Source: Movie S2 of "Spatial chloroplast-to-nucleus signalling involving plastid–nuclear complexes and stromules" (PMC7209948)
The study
The authors review how chloroplasts may communicate with the nucleus through physical contact. They consider two kinds of contact: chloroplasts lying against the nucleus (plastid–nuclear complexes) and stromules, which are thin, stroma-filled tubes extending from the plastid body. The movie illustrates the review with previously unpublished images.

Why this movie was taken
It follows chloroplasts and stromules in living Nicotiana benthamiana leaf epidermal cells during a plant immune response; the legend refers to infection with the bacterium Pseudomonas syringae. Magenta is TagRFP fused to the chloroplast transit peptide of NRIP1, transiently expressed to show chloroplasts and stromules. Green is GFP-TUA6 (GFP-tagged alpha-tubulin, labelling microtubules) in a stably transgenic plant. No separate nuclear marker is described. There is a single two-colour panel of 20 frames. Scale bar 20 µm. No clock is printed, and the frame interval is not given in the available text.

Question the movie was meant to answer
How do stromules and chloroplast bodies behave over time in these cells, and does the position of chloroplast bodies relative to the nucleus change?

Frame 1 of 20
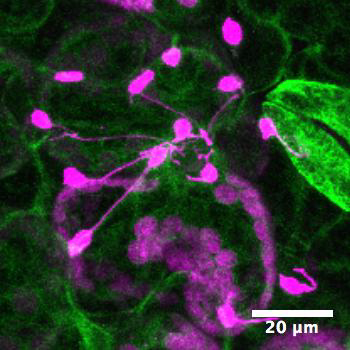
This leaf epidermal cell is responding to an immune challenge, and its chloroplasts have already extended stromules, thin tubes of stroma bounded by the plastid envelope. TagRFP carrying the NRIP1 transit peptide fills the stroma, so it shows both bodies and tubes, while GFP-TUA6 reports microtubules, which in other work guide stromule extension, with actin providing anchor points (PMC5815851). The dimmer, packed plastids below are probably chloroplasts of underlying mesophyll cells that do not express the reporter, seen by chlorophyll autofluorescence. The paired cells with intense GFP-TUA6 are guard cells around a stomatal pore.

Three chloroplast bodies and several short, branched stromules surround a rounded region about 9 µm across that is poor in both markers and faintly rimmed by GFP-TUA6. It is probably the nucleus, with cytoplasm and microtubules around it, although no nuclear marker confirms this. More distant chloroplasts send stromules toward the same place, some over 20 µm long and nearly straight, as if held under tension or laid along a track. Diffuse tubulin signal leaves individual tracks unresolved here.

The cell therefore starts with a perinuclear cluster already in place. The experiment asks whether the stromules stay anchored there, grow or retract, and whether their chloroplast bodies move toward the nucleus, which could shorten the route for pro-defence signals such as hydrogen peroxide.

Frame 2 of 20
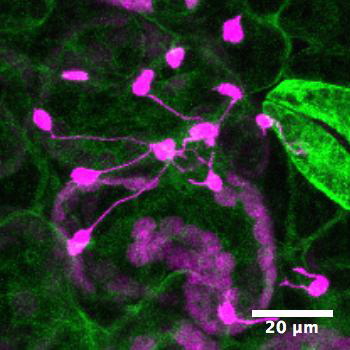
The perinuclear chloroplasts rearrange but stay grouped around the probable nucleus. The upper body slides about 5 µm along its edge, toward the guard-cell side, while the other two shift about 2 µm. Short stromules still line the enclosed region, so contact seems to persist while the bodies move, though the nucleus itself may also be shifting.

The long stromules stay directed at the cluster but change course. The lower-left one, nearly straight before, now bends midway with its chloroplast hardly moved, which suggests slack, lateral pulling or a new attachment. One neighbouring body advances about 2 µm toward the cluster; most other distant bodies move little.

The clearest clue to anchoring lies away from the nucleus: the isolated lower-right chloroplast moves about 6 µm outward, while the tip of its looped stromule stays nearly in place and a second thin tube is left behind. Stroma has probably flowed into the moving body while envelope attachments held, perhaps to actin. Stromules can thus form by body displacement as well as tip growth. Microtubule tracks remain unresolved.

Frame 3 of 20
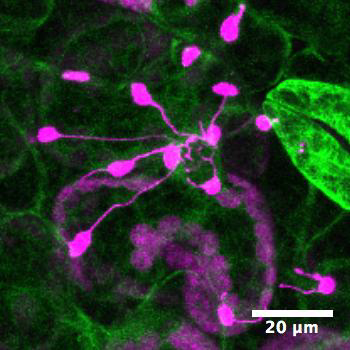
One distant chloroplast now makes a clear move toward the probable nucleus. The body left of the cluster advances about 9 µm, while the stromule ahead of it shortens from roughly 14 to 8 µm and stays joined to the cluster. A thin stromule now trails back toward the body's former position. The leading tube probably pulled or guided the body while the rear envelope stayed attached, although a motor acting on the body, or cytoplasmic flow, could look the same.

The far-left chloroplast turns into line with its long stromule, whose kink straightens, as expected under tension. Movement is not uniformly inward: the stromule-free body above drifts about 4 µm sideways, and the lower-right one moves about 2 µm further out with its tube tip still fixed, supporting anchoring.

The perinuclear bodies shift only 1–3 µm, and their branched stromules now outline the enclosed region more completely, consistent with wrapping around a nucleus.

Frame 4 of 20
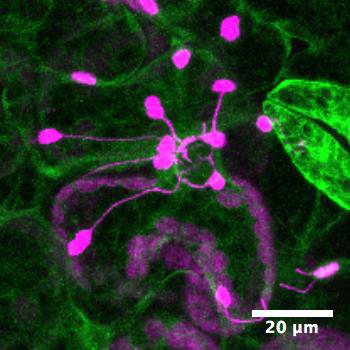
The incoming chloroplast completes its approach and joins the perinuclear cluster. It advances about 11–13 µm, using up the stromule ahead of it, and now abuts the left perinuclear body, adding a fourth to the group. Its trailing stromule lengthens to nearly 20 µm with the far end roughly in place, so the rear envelope probably stayed anchored while stroma was drawn out behind. The upper-left chloroplast also moves about 5 µm inward as its leading stromule shortens, a second case consistent with pulling along an attached tube.

A diffuse GFP-TUA6 band now runs beside the trailing stromule toward the cluster. It could contain guiding microtubules, but also a cytoplasmic strand carrying the body by flow.

The lower-left stromule hooks sharply below the cluster, suggesting a shifted or added attachment. Two lower chloroplasts move 4–5 µm while their tube ends hold, again supporting anchoring. The far-left body stays put, so having a stromule directed at the cluster does not ensure immediate inward movement.

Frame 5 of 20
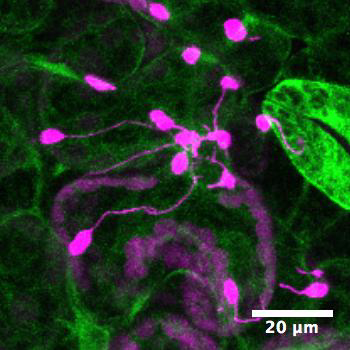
The whole perinuclear group now shifts toward the guard cells and carries its attached stromules along. The two right-hand bodies move 2–3 µm and the two left-hand ones about 4–5 µm or more, while the guard cells and mesophyll plastids stay put, so this is not stage drift. Probably the nucleus and its plastids move together, by actin-based transport or cytoplasmic flow; several unattached chloroplasts above shift the same way. The lower-left stromule stretches by about 4 µm while its body stays still, as expected if its tip is held at the cluster.

The upper-left chloroplast closes in, its leading stromule shortening to about 3 µm. The far-left stromule instead bends sideways, so an attached tube need not pull its body inward. The wrapping is dynamic too: the lower-right body's tube now ends as a short stub, leaving a gap.

The isolated lower-right chloroplast moves about 5 µm while both tube tips hold. One tube now ends in a small bulb that looks separate, though an out-of-focus bridge could remain.

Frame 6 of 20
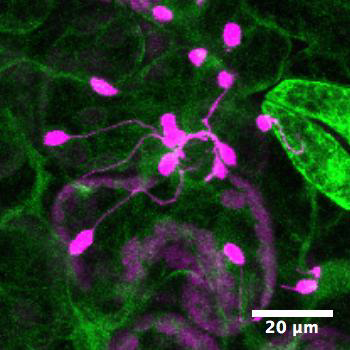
The perinuclear group now tightens around the probable nucleus. The upper-left chloroplast docks against the left body, making five in the cluster, while the two right-hand bodies converge by 3–4 µm each until they nearly touch. A thick stromule arc bridges the two sides, so the enclosed round region, about 8 µm across, stands out more clearly. The left-hand bodies slide back about 3 µm, so the previous shift toward the guard cells was not steady transport.

The lower chloroplast advances about 9 µm toward the cluster with no visible leading stromule. Its rear tube stretches straight from a bend that stays fixed, showing that a body can move inward while its stromule trails; actin-based motility or cytoplasmic flow probably drives it.

The lower-left stromule is drawn sideways into a sharp kink while its body stays still, suggesting force applied midway along the tube. The isolated lower-right chloroplast moves back about 2.5 µm toward its fixed tube tip, shortening that tube, so its outward movement was reversible.

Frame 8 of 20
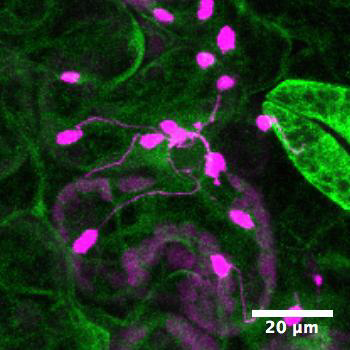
The perinuclear cluster now appears to lose a member, so docking is reversible. The lower-left cluster body slips about 9 µm out along the underside of the probable nucleus, and a body then appears some 15 µm beyond, past the right-hand pair. It is probably the same chloroplast, carried fast by actin-based motility or streaming. The stromule-free chloroplast above the far-left one also runs fast, about 8 µm away from the cluster in the last interval. The stromules stay: thin tubes now line the left and lower edges of the enclosed region, and the lower-left stromule, its midway kink gone, loops to that lower edge while its own body barely moves. Perinuclear stromule contact can thus outlast body docking.

The far-left chloroplast finally moves about 3.5 µm inward, but its stromule bows out, so tension along the whole tube is unlikely to be driving it. The lower chloroplast swings sideways about its fixed tube end.

The lower-right bulb is joined to its chloroplast by a thin tube when that body moves away; the bulb stays within about 2 µm while the body wanders, supporting anchoring.

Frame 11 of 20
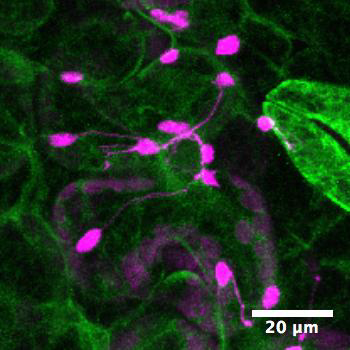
The departing chloroplast completes its exit: the body that probably left the cluster runs about 21 µm further away in one frame interval, moves about 4 µm in the next, then stops. The isolated lower-right chloroplast is the nearest alternative source, but a thread from its bulb leads to a different body, at the edge of the field. A fast run followed by a pause, with no visible leading stromule, fits myosin-driven transport on actin or streaming.

A chloroplast that had no stromule now acquires one. The upper-left body shows a tube about 6 µm long in frame 9, and by frame 10 a faint thread of about 18 µm joins it to the cluster's left side, through very fast extension or because a thread came into focus.

At least four bodies remain around the probable nucleus. The right-hand pair slides apart but stays joined by a thin bridge. The left body moves in, then retreats about 5 µm, drawing out the stromule that ties it to the cluster. Its rear stromule shortens throughout, from about 18 to 10 µm; its far end creeps inward, so the tube is probably slipping or retracting, and the final drop also reflects the body backing toward that end.

The tubes along the nucleus's left and lower edges become faint, from focus, bleaching or loss. The lower-left stromule loses its loop yet still reaches the underside, its body nearly still.

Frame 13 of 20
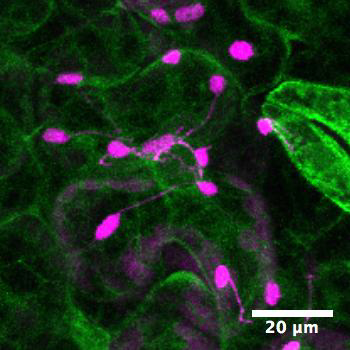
The lower-left chloroplast, nearly still until now, finally moves toward the probable nucleus, advancing about 6 µm between frames 12 and 13. Its stromule shortens from roughly 25 to 20 µm and pulls straight, with its far end still at the lower right-hand body. That is the geometry expected if an anchored tube hauls its body in, though a push from actin or flow is possible. A faint thread behind the body suggests some envelope stayed attached.

The left body does the opposite, backing about 7 µm away from the cluster, mostly in the first interval. Its rear stromule curls into a hook, then shortens, while its tip barely moves, so this end is probably anchored and the tube has gone slack.

The upper-left chloroplast keeps its long, faint stromule, whose tip lies beside the far-left stromule at the cluster's edge, while its body stays still: contact without inward movement.

The upper cluster body slides about 5 µm and dims; other reporter-filled bodies dim too, so bleaching as well as focus may contribute. Thin tubes again cross or edge the nuclear region. The upper stromule stays joined to its own body.

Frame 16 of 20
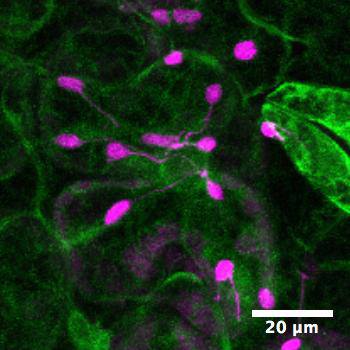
Chloroplasts on several sides now draw closer to the probable nucleus. The lower-left body advances another 4 µm, mostly by frame 15, while the far-left and upper bodies gain about 2–3 µm.

The upper-left stromule goes the other way. Its thread reaches the cluster's edge in frame 14, shows a small knob at its tip in frame 15, and by frame 16 ends freely about 4 µm short, while its body has hardly moved. Its contact probably let go without pulling the chloroplast in.

The lower-left stromule carries a knob at the nuclear underside for two frames while its body keeps advancing. A fainter thread probably continues past the knob to the tube of the lower right-hand chloroplast, and by frame 16 the stromule clearly reaches a bulb beside that body. The knob may mark an attachment or branch point at the nuclear edge rather than the tube's end.

The right-hand pair's bridge parts, so it was probably contact, not lasting stromal continuity. The lower partner instead trails a stromule across the nuclear region. GFP-TUA6 still rims that region, as expected for cytoplasm and microtubules around a nucleus.

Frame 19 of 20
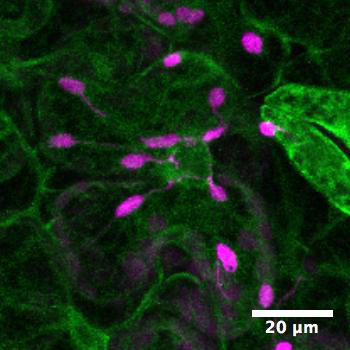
The two left-hand chloroplasts keep closing on the probable nucleus while their stromules hold its edge. The left body reverses its earlier retreat and gains about 5 µm in steps as its stromule shortens; the tip, now forked, lies at the nuclear margin. The lower-left body gains about 3 µm and trails a faint thread. Its stromule shows a small knob where it meets the nuclear underside, then follows the lower edge, supporting attachment at the nuclear rim. Pulling fits both, though actin-driven pushing would look similar.

The lower right-hand body's tube swings from across the nucleus to its right rim and reaches the upper partner again, so the parting at frame 16 was temporary; contact and fusion cannot be separated here. Diffuse GFP-TUA6 now covers the enclosed region, probably perinuclear cytoplasm or microtubules grazed by the focal plane.

Convergence is not universal: the upper-left stromule shortens by about 4 µm from its free end while its body stays put. The remaining tube grows brighter as it shortens, although its body fades, so this is probably true tip retraction rather than a tip leaving focus or bleaching.

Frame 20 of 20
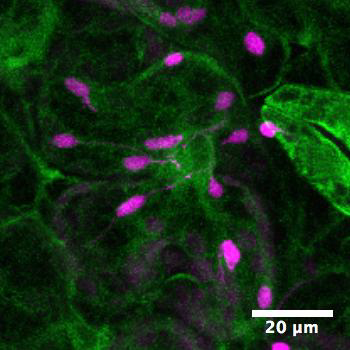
The upper right-hand chloroplast leaves the probable nucleus, running about 6 µm toward the guard cells in one interval with a short stromule tapering back toward the cluster. The lower partner's tube stays along the right nuclear rim, so their link was probably contact or a weak tether, not lasting stromal continuity. A faint tube crosses the vacated site and seems to reach the chloroplast above, so stromule contact may outlast the body's departure.

The left and lower-left bodies advance by less than 1 µm, but their stromules still end at the nuclear region. The upper-left stromule shortens by another 3 µm or so from its tip while its body moves only slightly, strengthening the case for retraction.

GFP-TUA6 more clearly rims a darker core and continues into a strand below, as expected for perinuclear cytoplasm and microtubules around a nucleus. The movie thus ends with clustering still dynamic: bodies approach and leave, while stromules often maintain contact.

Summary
In this epidermal cell, chloroplasts and their stromules form a changing network around a probable nucleus, a region rimmed by GFP-TUA6. With no clock, times are frame numbers. Three bodies already surround the nucleus in frame 1, with longer stromules converging from others. By frame 6 two more bodies have docked, their leading stromules shortening as they approach. One body then apparently slips away and makes a fast run (frames 7–11). An upper-left chloroplast that had no stromule gains one that reaches the cluster's edge by frame 10, lets go by frame 16 and retracts to frame 20, its body hardly moving toward the nucleus. From frame 13 the lower-left chloroplast, nearly still until then, moves in behind its shortening stromule, from about 34 µm from the nuclear centre in frame 1 to 19 µm in frame 20. The left body retreats and then returns, while an upper right-hand body leaves in frame 20. Anchored tubes probably pull some bodies, while actin-based transport or cytoplasmic flow probably carries others. In other work microtubules guide stromule extension, and stromules around nuclei connect to actin rather than clearly to microtubules (PMC5815851); here GFP-TUA6 resolves few tracks, and actin is unlabelled.

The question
Partly. Chloroplast position relative to the probable nucleus clearly changes, but in both directions: bodies approach and dock in frames 3–6, leave in frames 7–11 and 20, and approach again in frames 13–19. Stromules extend, bend, shift contacts and retract, and shortening of a leading stromule often accompanies inward movement (frames 3–6, 13–20), consistent with pulling. Pulling is not required, since the lower chloroplast moves inward in frame 6 with no visible leading stromule; nor is contact sufficient, since the upper-left stromule reaches the cluster and withdraws. The movie cannot establish force, net clustering or an immune cause: it shows one cell and one view, without a nuclear marker, actin label or uninfected control, and TagRFP fades, so late loss of thin tubes is uncertain. Stromule-directed movement also occurs without immune induction (PMC5815851), and Agrobacterium, if used for the transient expression, can itself induce stromules and perinuclear plastids, depending on strain (PMC4062310).

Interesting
1. Some tube ends hold while their bodies move (lower-right chloroplast, frames 2–8; left body's trailing stromule, frames 3–4). Stromules may therefore form by body displacement from an anchor. I am fairly confident of the geometry, less of the mechanism. Test: image actin, and cut the tube or its anchor by laser.

2. The lower-left stromule has a knob at nearly the same place on the nuclear underside in frames 14–15 and 19 while its body advances. It may be a nuclear-edge attachment that bears load, although a fainter thread probably continues past it, so it could be only a branch or bulge. Confidence is low to moderate. Test: nuclear-envelope and plastid-envelope markers in fast three-dimensional imaging, then sever the stromule and look for recoil.

3. One body, probably the same individual that left the cluster, runs about 21 µm in one interval and then stops within two more (frames 8–11), and a stromule-free body runs about 8 µm in one interval (frames 7–8). Most tethered bodies move more slowly, in steps, though one covers 11–13 µm while docking in frame 4, so speed alone does not separate the two modes. Untethered plastids may use faster transport. Confidence is low. Test: faster imaging, photoconversion to track individuals, and separate myosin, actin and microtubule inhibition.

